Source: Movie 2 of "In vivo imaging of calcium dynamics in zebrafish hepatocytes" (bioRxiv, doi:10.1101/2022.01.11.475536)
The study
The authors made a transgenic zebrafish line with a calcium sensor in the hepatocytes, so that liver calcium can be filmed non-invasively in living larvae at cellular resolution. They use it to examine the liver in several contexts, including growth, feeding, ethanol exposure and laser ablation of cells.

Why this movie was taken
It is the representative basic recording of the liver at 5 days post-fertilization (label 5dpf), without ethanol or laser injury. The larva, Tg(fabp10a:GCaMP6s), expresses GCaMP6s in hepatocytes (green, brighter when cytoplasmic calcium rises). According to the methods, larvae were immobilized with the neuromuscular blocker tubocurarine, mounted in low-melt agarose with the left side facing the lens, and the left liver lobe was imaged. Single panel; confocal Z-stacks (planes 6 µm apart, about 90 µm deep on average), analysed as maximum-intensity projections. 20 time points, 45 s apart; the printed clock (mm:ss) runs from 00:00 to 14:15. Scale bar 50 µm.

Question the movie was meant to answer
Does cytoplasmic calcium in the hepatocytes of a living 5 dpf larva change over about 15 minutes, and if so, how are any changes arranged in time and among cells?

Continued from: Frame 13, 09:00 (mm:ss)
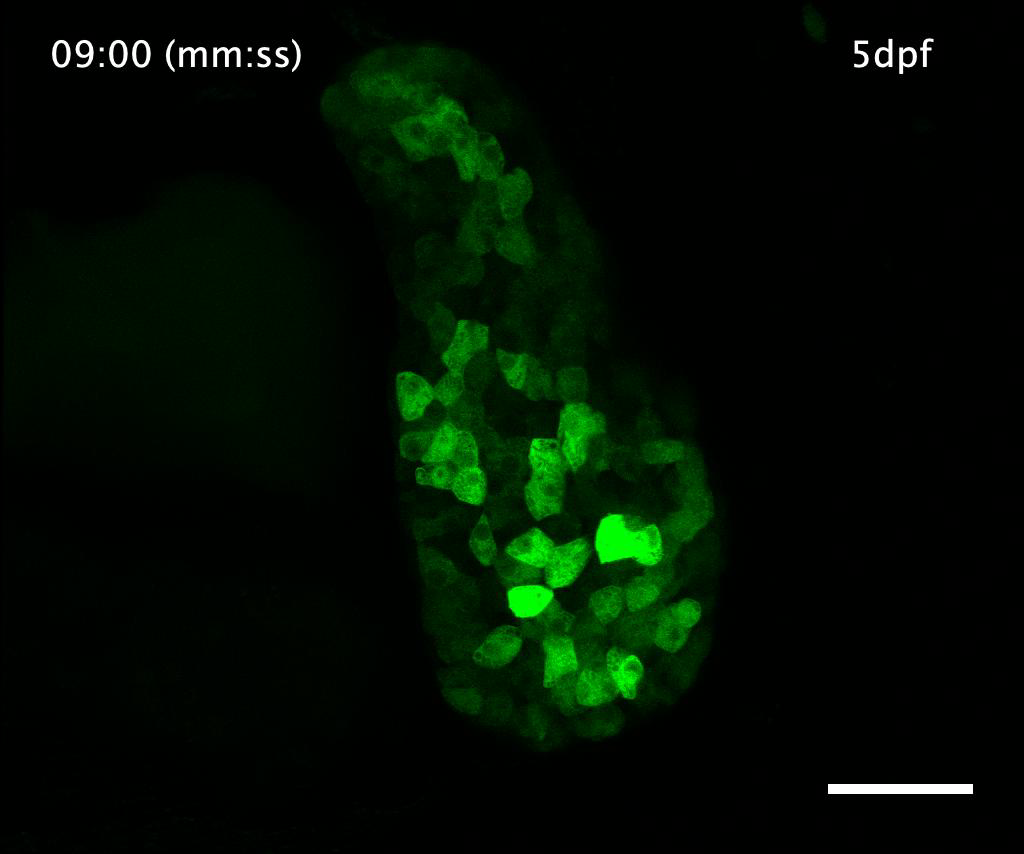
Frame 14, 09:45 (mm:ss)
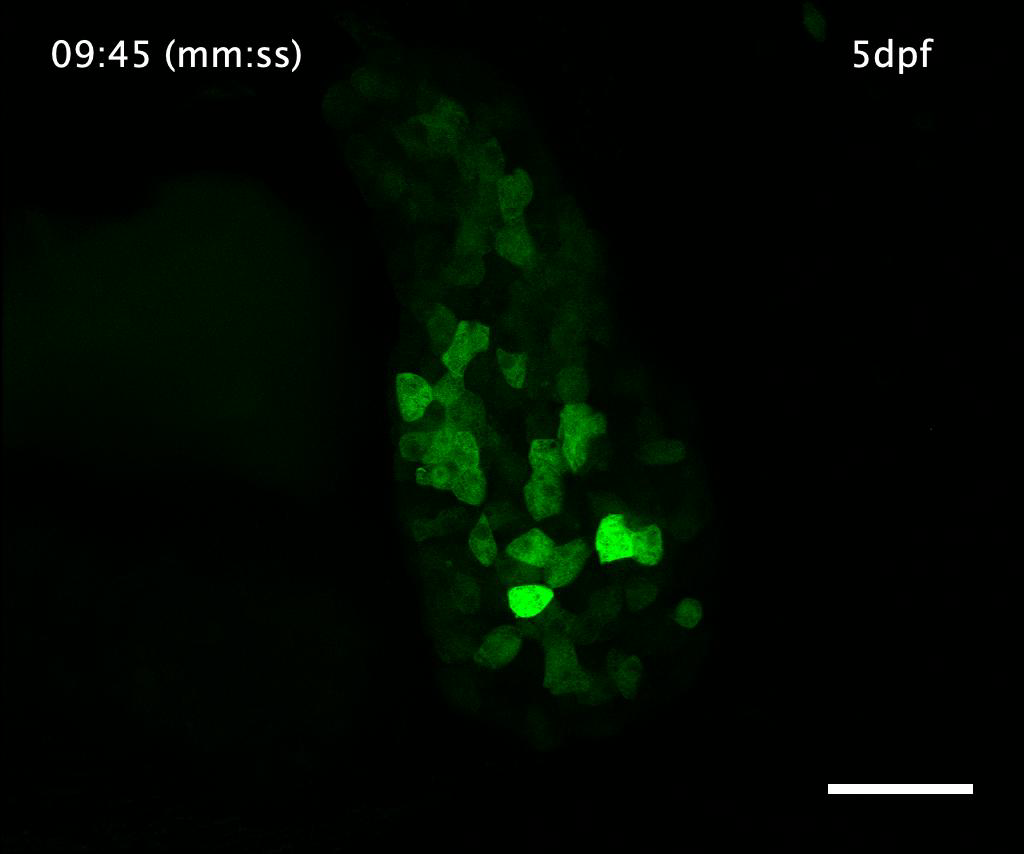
Hepatocytes at both ends of the lobe are lowering cytoplasmic calcium together, and the middle has begun to follow more slowly. Within 45 s the narrow-end cluster, the outer margin and most tip cells fall by well over half, as expected when pumps outpace release, while the middle loses roughly a third. The general decline that I said failed to appear at 09:00 has therefore come, one frame late and staggered, so a loosely recurring cue regains some support. Unchanged glow beside the liver and steady outlines in the neck argue that dimmer illumination or a depth shift is not the main cause.

Direct neighbours end their responses separately. A small round cell at the outer margin keeps nearly half its signal as the cell touching it goes nearly dark, the tapered middle cell outlasts the neighbour that followed it, and a cell on the margin bearing the chain hardly changes. Shared calcium rises evidently do not force shared recovery. In the intense pair, both cells fade; the brighter has just dropped below display saturation, showing that its calcium is falling too.

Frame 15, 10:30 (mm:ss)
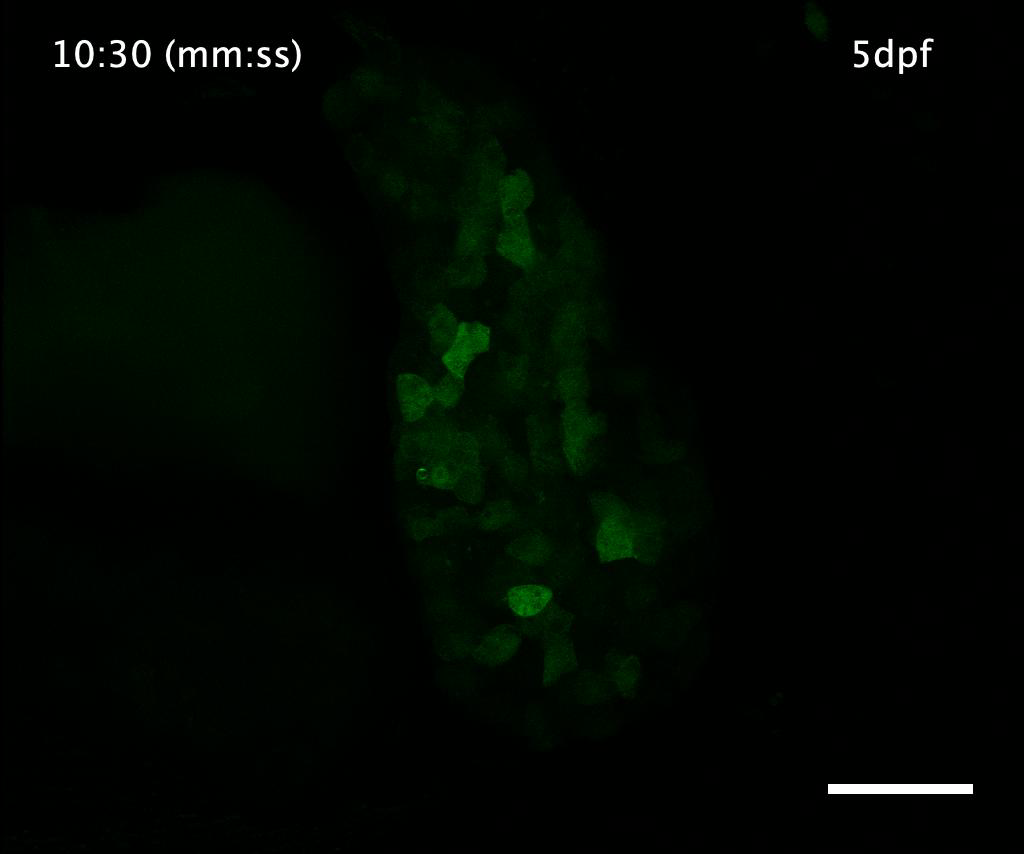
Hepatocytes in the middle of the lobe are completing their decline, so calcium is now low almost everywhere, as expected when store release wanes and pumps dominate. The two stacked central cells and the tapered middle cell have nearly vanished, and the round outer-margin cell that had outlasted its neighbour is dark. The ends had finished nearly all their fall by 09:45, whereas the middle had fallen only about half way and reaches its low level one frame later. The middle therefore both joins and leaves the response late. With the earlier lull around 06:00, this makes two quiet phases about 4 min 30 s apart, consistent with a loosely recurring cue, though two lulls do not establish a rhythm.

The near-saturated cell by the tip and the intense pair have fallen steeply, confirming that much of their brightness was calcium; what remains may be incomplete clearance or high sensor expression. Cells of the neck toward the narrow end change little and keep sharp outlines, which argues against dimmer illumination or a large depth shift. They have dimmed slowly through both episodes without joining the second, so either their resting calcium is falling or the sensor is bleaching.

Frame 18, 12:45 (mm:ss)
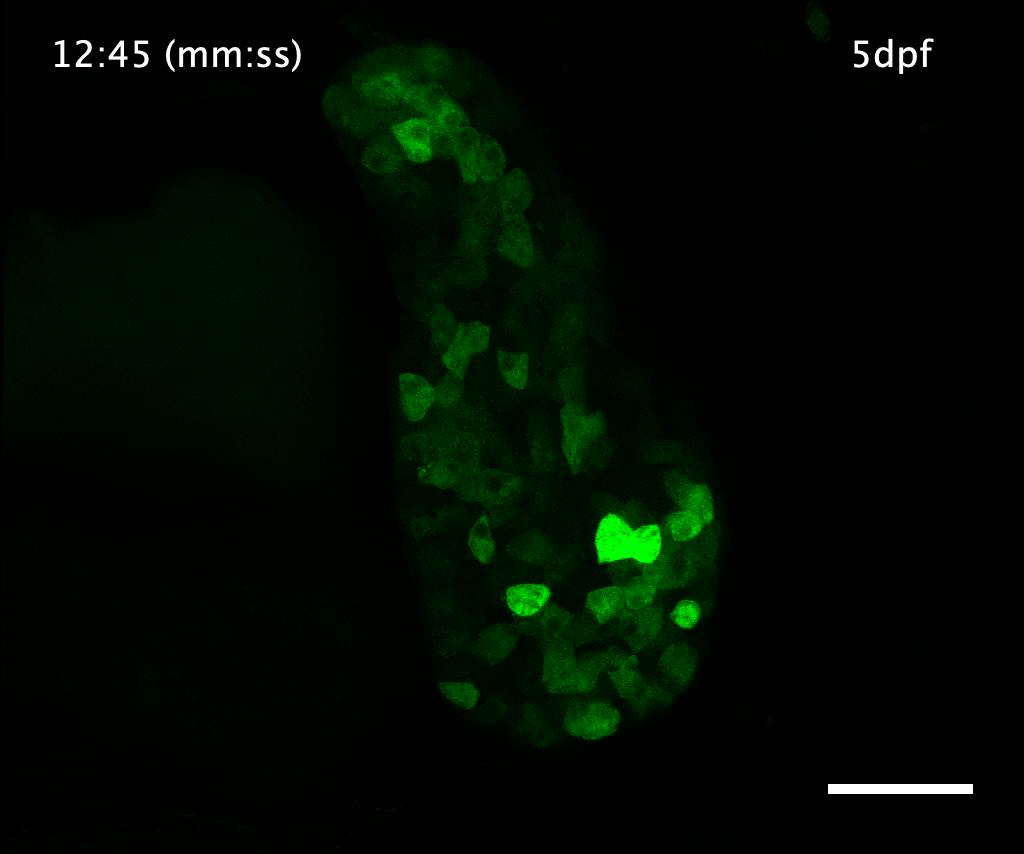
Hepatocytes at both ends of the lobe have launched a third regional calcium response after a lull that was deepest around 10:30 to 11:15. The original pair and the narrow tip led together: by 12:00 both cells of the pair had risen several-fold and the narrow tip had more than doubled, though from a much lower level, while the outer margin had only begun to brighten. By 12:45 the pair nears or reaches saturation, and many cells along the outer margin, the tip and the inner narrow end have risen, while the middle rises less. The pair may be especially sensitive, and gap junctions or ATP could recruit its neighbours, but the distant narrow tip's simultaneous rise again favours a shared cue.

The same cells respond again, including the round margin cell and the near-saturated cell by the tip, so responsiveness is probably a lasting property of each cell. In the inner broad end, a small tapered cell lights up without a bright neighbour.

The two-ended rises (03:00, 06:45, 12:45) are unevenly spaced, so this is recurrence rather than a steady rhythm. Steady outlines in the neck make a depth shift an unlikely cause.

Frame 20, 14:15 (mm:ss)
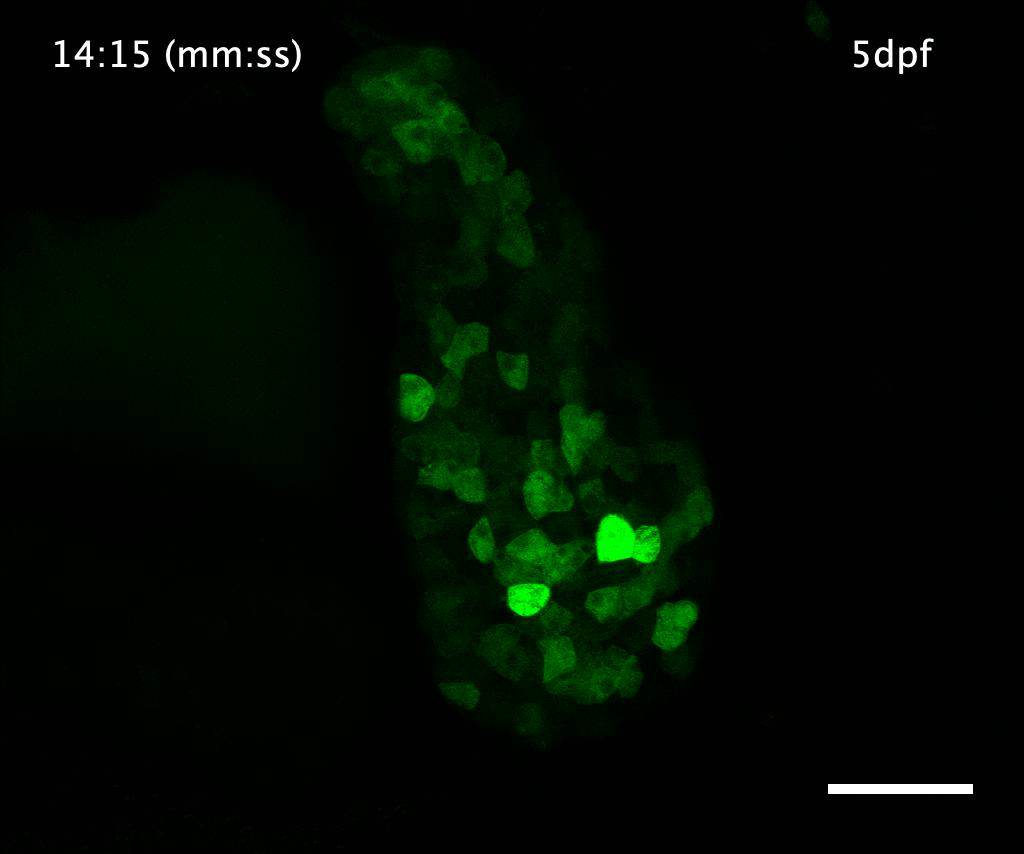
Hepatocyte calcium activity has again passed from the outer margin and narrow end of the lobe to its interior. By 13:30 the narrow end and outer margin dimmed as touching interior cells between the near-saturated cell and the intense pair brightened. A central cell above them also rose, and its neighbour joined by 14:15. This third outside-then-inside sequence (after 03:00 and 06:45) makes coincidence less likely. The interior group touches long-active cells, so gap junctions or local ATP could have recruited it, but a shared cue with later interior responses fits too. The narrow end partly recovers at 14:15.

Recovery remains individual: one cell of the pair stays saturated while its partner falls, and the round margin cell dims slightly as the cell touching it rises.

Across 14 minutes, uninjured hepatocytes thus show repeated, cell-specific calcium transients that are coordinated well beyond chance: three times the outer margin and both tips rise, then the interior, over one or two frames, and twice most of the lobe falls together. The neck stays out of the last two episodes. No fast wavefront is resolved, the timing is not steady, and the trigger remains unidentified.

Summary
Hepatocytes in this lobe repeatedly raise and clear cytoplasmic calcium, reported by GCaMP6s. From other work, IP3 probably releases it from the endoplasmic reticulum and pumps return or export it; neither step was filmed. At 00:00 a chain of touching cells was brightest; by 00:45 its middle had dimmed and a pair toward the broad end had fired. Isolated flickers gave way to rises along the outer margin and both tips (03:00), then a widespread interior mosaic (03:45) and the middle (04:30). Calcium then fell across most of the lobe to a lull around 06:00. The ends rose again at 06:45, the interior at 07:30 and the middle up to 09:00; the ends fell by 09:45 and the middle finished falling by 10:30. After a second lull (10:30 to 11:15), the pair and narrow tip led a third rise by 12:00, the outer margin followed by 12:45, and interior cells brightened from 13:30. The neck took no part after 04:30 and dimmed slowly. Neighbours often rose together but recovered separately. This suggests a shared cue, local coupling, or both, acting on cells with different sensitivities; the cue remains unidentified.

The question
Yes: hepatocyte calcium changes within 45 s in a living, uninjured larva, and the movie shows this clearly. Cells that stay in place brighten, dim and brighten again (00:00 to 00:45, 03:45, 06:45, 09:45, 14:15), too fast for changes in sensor expression, while the glow beside the liver is steady and neck cells keep their outlines.

The arrangement is partly answered. Activity mixes single cells, touching groups and three regional episodes (03:00 to 04:30, 06:45 to 09:00, 12:00 to 14:15), with no steady rhythm. The coordination exceeds chance: about 40% of the lobe rises together at 03:45 and 06:45, and about 80% falls together at 05:15. Hormone-evoked liver waves typically travel at 15-25 µm/s (PMC8662697) and would cross this lobe between frames, so a fast wave cannot be told from a simultaneous cue. Projection also hides depth, and saturation hides peaks. One larva cannot show how typical this is, and a paralysed, mounted animal may not represent rest.

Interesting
1. The intense pair and the near-saturated cell by the tip respond repeatedly, and the pair, with the narrow tip, led the third rise. They may be unusually sensitive. I am fairly sure they recur, unsure why, since high sensor expression could exaggerate them. A calcium-insensitive reference protein in hepatocytes, with longer recordings, would separate these.

2. The pair rises together yet its members recover separately (01:30, 14:15). Shared stimulation with cell-specific clearance or continued release could explain this. The divergence is clear; the mechanism is a guess. Faster single-plane imaging, with gap junctions or ATP receptors blocked separately, would test it.

3. Cells along the outer margin and tips rose before interior cells three times, but the margin bearing the chain did not lead. In the first two episodes, cells responding one frame later lay about 20 µm further in. Spread at that pace, near 0.5 µm/s, would be far slower than known liver waves, so later responses of interior cells to a shared cue, or slow diffusion of a messenger, are likelier. I am fairly sure of the order, less so of the cause. Fast volumetric imaging would check it; tracking blood flow and locally uncaging IP3 could help separate the explanations.

